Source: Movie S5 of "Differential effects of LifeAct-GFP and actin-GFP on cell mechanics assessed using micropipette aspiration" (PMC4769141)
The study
The authors compare two ways of labelling actin in live cells, LifeAct-GFP and actin-GFP, and ask whether either label alters how cells deform. Single rounded cells, detached and in suspension, are partly sucked into a glass micropipette (inner diameter 7-8 µm) and imaged by confocal microscopy.

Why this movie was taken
It shows one cell expressing LifeAct-GFP, a small peptide that binds filamentous actin (F-actin), delivered by adenovirus. The cell is most likely a human bone marrow mesenchymal stem cell; the caption does not say. Single panel, fluorescence channel only: green is LifeAct-GFP, so the glass pipette is not visible; from the frames, it appears to lie to the right of the cell. In the methods, a small holding pressure (50 Pa) is followed by a step suction of 0.76 kPa, applied at 0.38 kPa/s, with images every 2 s over 3 min; the movie's own timing is not stated and no clock is seen. The caption gives a 10 µm scale bar, not evident in the frames checked.

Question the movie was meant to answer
How does the labelled actin, including that at the cell edge, change over time while the cell is under suction?

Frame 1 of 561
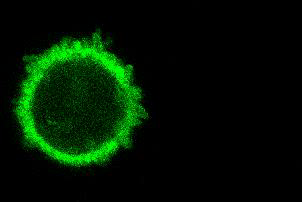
A detached cell has lost its adhesions and stress fibres, so its shape and stiffness depend largely on the actin cortex, a thin F-actin meshwork crosslinked by proteins such as α-actinin and filamin, tensed by myosin II and tied to the membrane by ezrin-family linkers. In other rounded cells this mesh turns over within tens of seconds, so it resists a quick pull elastically but can flow and rebuild under a sustained one. Suction will test that balance by drawing part of the cell into the pipette, while LifeAct-GFP reports where F-actin stays, thins or reassembles.

At this moment the cell is still nearly spherical, with no tongue extending toward the pipette, so the main deformation has not begun. LifeAct forms a closed ring at the edge around a dim interior; apart from one faint, short streak near the rear, perhaps a small actin bundle or actin-coated vesicle, the inner signal is probably unbound probe and sparse filaments. The ring is uneven, and short actin-containing projections stud much of the surface, probably microvilli or membrane folds storing spare membrane after rounding, though small blebs are possible. Toward the pipette the actin band is more ragged and about a quarter dimmer than at the rear, which could reflect holding pressure or simply natural variation. Blur and surface folds make the cortex look thicker than it is.

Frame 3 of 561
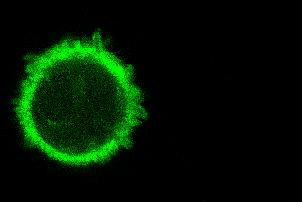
The cell holds its resting shape over this interval: the LifeAct ring stays closed and round, no part of the cell advances toward the pipette, and the small flicker along the ring and in the interior is no more than noise. Its cortex is therefore still balancing myosin-driven tension and internal pressure against whatever holding suction is present, and the main pressure step has either not begun or not yet produced visible strain.

The same projections keep their positions and approximate lengths, including the tall one on the upper side and the tuft facing the pipette. This fits actin-supported microvilli or folds, but the interval is probably too short to exclude blebs, which in other cells grow and retract over several seconds to a minute. The dimmer, ragged cortex facing the pipette is also unchanged, so it is part of the starting state against which later thinning should be judged.

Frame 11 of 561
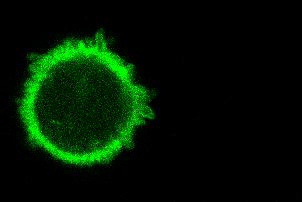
Suction has probably begun to load the cell: the whole body moves toward the pipette by about 0.6 µm, taking the tongue-side channel as 7-8 µm wide. The dense cortex facing the mouth moves no further than the rear does, so it is being carried along rather than stretched or made to flow, and the LifeAct ring stays closed, with no clear new thinning beyond the dimmer patch already present.

What yields first is the surface above that cortex. The tips of the projections facing the pipette advance about twice as far as the body, reaching forward and looking more separated, while those elsewhere simply travel with the cell. Beyond one part of this tuft a very faint smear of signal has appeared where there was none, possibly the first membrane and cytoplasm to move ahead of the dense actin. No tongue has formed yet. Inflow and suction probably stretch these flexible folds or microvilli before the stiffer cortex beneath yields; new actin assembly is possible but not needed to explain this. A slight tilt of the cell could also contribute.

The faint internal streak persists and moves with the cell, as expected of a structure held inside it.

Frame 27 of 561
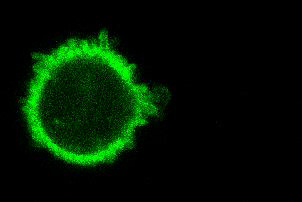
A first small tongue is now forming: the faint smear ahead of the tuft facing the pipette grows into a rounded cap, first as a wisp and then with a weak LifeAct rim, and the leading edge gains roughly 3 µm. The bright cortex stays behind at the cap's base, so membrane and cytoplasm have probably moved ahead of the dense actin. This could be a bleb, where suction pulls membrane off its ezrin-type linkers, as bone marrow stem cells do readily at only about 0.15 kPa (PMC4255193), or reserve folds being drawn flat with only sparse actin beneath. The weak rim could be stretched or newly assembling cortex, though a cap partly out of focus would also look dim.

The main cell body still follows slowly, and its rear advances slightly more than the cortex at the front, so the body shortens a little along the pipette axis. It is probably being pressed against the pipette mouth. Elsewhere the ring remains closed and the projections persist, so the response is local. The internal streak is still there; its apparent length varies from image to image within the noise.

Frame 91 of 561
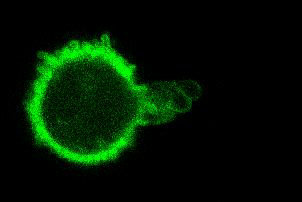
The tongue advances in steps that look like serial blebbing. The first cap spreads to the width of the pipette, then its rim holds its position while a faint wisp appears ahead of it and rounds into a second lobe. That lobe then nearly stalls, its LifeAct rim sharpens, and a third, narrower lobe emerges from one side. The older rims remain behind as arcs inside the tongue.

This points to blebbing rather than a simple smoothing-out of the surface at the mouth. Suction and internal pressure probably pull membrane off its cortex, cytoplasm fills the gap, and new actin assembles beneath the bare membrane. In other blebbing cells, expansion lasts about 10-30 s before a cortex re-forms (PMC4632591). The new rim stays far weaker than the body's ring, so it evidently cannot stop the next failure. Focus changes or overlapping lobes could mimic some arcs.

The dense actin stays largely at the tongue's base and the body remains round, so most strain is local. The projections on the body, however, are already a little shorter, so spare membrane may be drawn from well outside the pipette to feed the blebs. The tongue's straighter sides suggest confinement by the pipette wall.

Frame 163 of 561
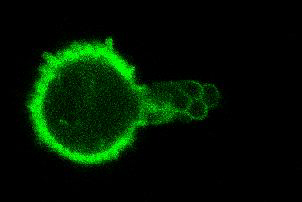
The tongue keeps lengthening by blebbing, and the weak point shifts from place to place across its tip. A faint lobe first appears beside the leading one; its LifeAct rim then sharpens until the two form a blunt front. That front advances only slightly before another wisp breaks out ahead of it and becomes the current rimmed tip. Each new cortex probably reinforces its patch just enough to send the next membrane detachment to a weaker neighbour.

The lobes do not retract as free blebs often do, so suction probably outweighs myosin contraction. Their old rims persist as foam-like partitions, probably cortex left behind when membrane peeled away, though overlapping lobes could look similar. The oldest arcs have blurred, consistent with disassembly, while a diffuse actin strand now reaches further from the base, perhaps collapsed rims or cortex being drawn in.

The rear of the body creeps toward a nearly fixed neck, as expected if the body supplies volume to the tongue. Its LifeAct ring stays thick, but the band across the mouth has faded from about three quarters to a little over half the brightness of the rear cortex, so cortex there is being thinned or drawn away. The projections on the body keep shortening, the tall one included, which fits spare membrane being used.

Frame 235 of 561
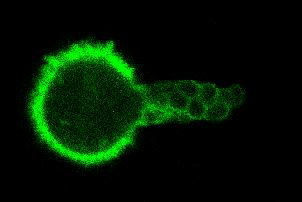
The tongue goes through two more blebbing cycles, again shifting sides. A haze first spreads beside the leading lobe and quickly fills a broad lobe, whose LifeAct rim appears faintly and then sharpens while its front stays almost still. Later a narrow, weakly rimmed lobe escapes on the opposite side. The early haze probably marks cytoplasm carrying unbound LifeAct and short filaments into the gap, before actin assembles under the bare membrane.

The older rims hold nearly fixed positions, so this lengthening happens mainly at the tip rather than by sliding the existing tongue forward. Their persistence suggests that disassembly is slow or offset by renewed assembly, although some may be walls between neighbouring blebs.

At the neck, the body is slightly more tapered and the basal actin strand is a little larger and more meshlike, perhaps as cortex is drawn inward. Across the middle of the mouth the actin band has faded further, to less than half the brightness of the rear cortex, while it holds up better along one side; elsewhere the ring stays thick. The body's outline is becoming smoother as its projections shorten.

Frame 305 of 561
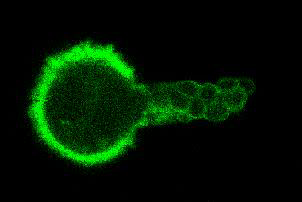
The tongue continues by blebbing, and this cycle shows a clear pause and failure. The narrow tip lobe first swells sideways into a round one, then its LifeAct rim becomes sharper and brighter while its front nearly stops, probably as a new cortex assembles and stiffens. Growth then breaks out beside it: a wisp becomes a small rimmed lobe, and another emerges ahead and becomes the leading point. The reinforced lobe barely moves, so its cortex withstands the suction locally while the less supported membrane next to it gives way.

Nearer the base, the older rims keep their contrast and the actin strand keeps its extent, so the cortex left inside the tongue is neither visibly dissolving nor spreading. The dim body interior now bulges further into the neck, by about 1 µm, and the actin band ahead of it fades to roughly a third of the rear cortex's brightness; cytoplasm, or possibly the unlabelled nucleus, may be wedging there. The body's dense ring keeps its thickness, but the projections go on shortening: the tall one is now only a stub, and most of the fringe present at the start has gone.

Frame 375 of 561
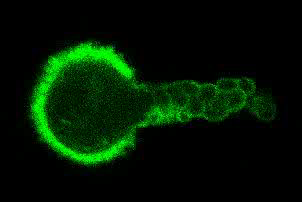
The tongue lengthens by almost a fifth through one large bleb at its tip, while the older lobes hold their places. A haze appears beside the leading small lobe, near its junction with the reinforced round one, and runs forward quickly. Its front then nearly stops as the lobe fills and rounds, and a weak LifeAct rim becomes visible only at the end. This again fits cytoplasm entering first and cortex assembling later, although a bleb moving into focus would also sharpen. Its narrow connection to the older lobes suggests that cytoplasm escaped through a small gap in otherwise holding cortex.

At the neck, the dim interior wedges deeper into the tongue, and the actin band across the middle of the mouth fades to the level of the tongue's contents: the once closed ring is now open there. Actin near the base becomes brighter and more concentrated along one side, and its summed signal rises slightly, so at least some cortex is probably being pushed aside and compacted rather than simply lost, with local assembly also possible. The rear creeps slightly toward the neck, but the body's dense ring shows no clear thinning.

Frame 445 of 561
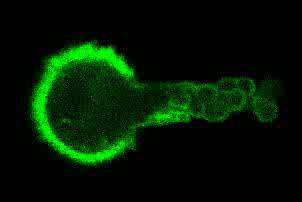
The deformation now shifts from the tip toward the base of the tongue. The large leading bleb barely advances while its LifeAct rim becomes clearer, as expected if new cortex is assembling beneath its membrane and halting it. A new haze then appears beside it and spreads slightly ahead, but stays without a distinct rim. It is probably the next bleb before its cortex forms, or one lying out of focus.

At the neck, the dim interior pushes steadily deeper, and the nearby actin mesh compacts into a narrower, brighter band along one wall, while the opposite wall keeps only a thin actin line. This strengthens the case for cortex being displaced and compressed by a bulky wedge of cytoplasm or the unlabelled nucleus, though local assembly could add to the brightening. The older partitions just ahead lose definition, so the foam is probably being crushed or dismantled there, while rims nearer the tip persist. The body's dense ring remains essentially unchanged.

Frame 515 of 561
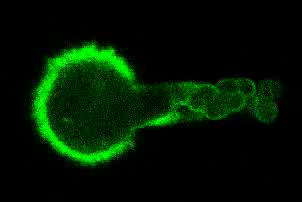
The tongue has nearly stopped lengthening, and the remaining change is a remodelling of actin near its base. The leading bleb and its neighbouring haze fill out side by side with almost no advance, and the haze gains only a faint edge. New cortex, wall confinement or falling driving force could each be holding the tip.

Behind it, the dim wedge creeps forward and the compacted actin band becomes shorter and denser along its wall. Actin just ahead of the band first shifts forward and then disappears from the wall, and a small dark pocket opens there and persists, edged by a thin LifeAct line. The pocket is darker than the neighbouring lobes but about as bright as the cytoplasm in the body and far above the fluid outside, so it could be a small cytoplasmic compartment, although blur from its bright walls means a vacuole or trapped fluid cannot be excluded. Its appearance fits actin pulling away, or being dismantled, as the band compacts.

Rims in the middle of the tongue look slightly sharper again, so part of their earlier loss of definition was probably focus, but the lobes that lay nearest the wedge do not return. The body's dense ring shows no clear thinning.

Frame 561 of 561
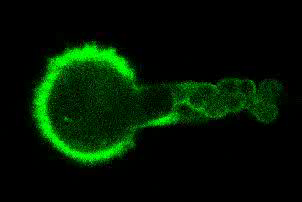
The cell ends close to a standstill: the tip advances barely at all, and its two neighbouring lobes fill out without gaining a crisp LifeAct rim. Since the tip holds without an obvious new cortex, wall confinement, limited cytoplasm supply through the crowded tongue, or reduced driving force probably contributes.

At the base, the dim wedge edges forward and ends in a blunter, better-defined front against the actin mesh. That shape suits a stiff body such as the nucleus, but its darkness, about half that of the body's interior, is weak evidence, because less out-of-focus cortex overlies it than overlies the main body. The compacted band and dark pocket persist, while small changes in rim sharpness are within focus flicker.

Over the whole movie, the cell has therefore deformed mainly by local membrane detachment and weak cortical rebuilding inside the pipette. The dense cortex outside stays thick, about as wide at the rear as at the start and slightly brighter, but almost all of the fringe of projections has gone. The tongue's side wall alone adds far more area than the slight shrinkage of the body gives up, so spare surface, probably including these folds or microvilli, must have been drawn on.

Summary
In this rounded cell, a tensed actin cortex bound to the membrane resists suction. It begins as a closed LifeAct ring with surface projections (frame 1). By frame 11 the body has shifted slightly, the projections facing the pipette reach forward and a faint wisp appears ahead of them; by frame 27 this is a weakly labelled cap ahead of the dense cortex at the mouth.

From about frames 27 to 375, the tongue lengthens mainly by serial blebbing: a haze fills a new lobe, a faint rim sharpens as the lobe stalls, and a neighbouring site gives way. Suction and internal pressure probably peel membrane from cortex, and new actin then assembles beneath it. Old rims persist as foam-like partitions.

After frame 375, advance nearly stops at roughly 3.5 tongue widths, while a dim wedge pushes through the neck and actin compacts along one wall. The body's ring stays thick, but its projections shorten steadily from about frame 40 and are mostly gone by frame 305. Each image is held for eight frames, so the movie contains 71 images; at the stated 2 s spacing this would be about 140 s, with a new lobe roughly every 6-14 s.

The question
The movie answers this partly. Edge actin changes locally. At the mouth the LifeAct band is about three quarters as bright as the rear cortex in frame 1, less than half in its middle by frame 235, and indistinguishable from the tongue's contents by about frames 375-400; the remaining ring keeps its thickness and brightens slightly. Inside the tongue, LifeAct marks weak rims that appear after lobes expand (frames 91–375), then a dense band near the base (frames 445–561). The final tip lobes contain diffuse signal without crisp rims. Related work on human stem cells also saw membrane leave the cortex under suction, followed by a new cortex in the bleb (PMC4255193).

The movie cannot separate new assembly from flow or focus change, and near-saturated brightness could hide modest thinning of the ring. One LifeAct cell also cannot show whether the label alters deformation. Another LifeAct cell in the same paper (Movie S3) makes a similar foam of rims, and an actin-GFP cell (Movie S7) makes one smooth tongue, but single cells, the latter with a noisier signal, do not settle it.

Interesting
Successive blebs leave rims behind instead of retracting, although free blebs typically retract over 1-2 min (PMC4632591). Suction may outweigh myosin contraction, leaving shed cortex or walls between blebs. I am fairly confident of serial blebbing, less so of what the rims are. A membrane dye with LifeAct and ezrin, imaged in 3D, would distinguish these; inhibiting myosin would test its role.

The dim wedge enters as basal actin becomes a bright band (frames 375–561). It could be the nucleus displacing cortex and restricting cytoplasm supply to the tip. I am fairly confident that cortex is displaced, but unsure of the wedge's identity, and the band loses area after about frame 480, so some actin is probably lost as well. A live DNA dye would test the identity; photobleaching the band would measure actin turnover there.

The body's edge becomes smoother as its projections shorten, and this happens while the tongue is growing fastest. The tongue's side wall adds roughly half the area of the starting sphere, while the body's radius falls only about 4%, so spare membrane must come from somewhere. Folds or microvilli may supply it, though tilt or spontaneous loss could contribute. I am confident of the smoothing and moderately sure of the cause. Membrane imaging in 3D, with an unsuctioned control, could balance lost fold area against tongue area.

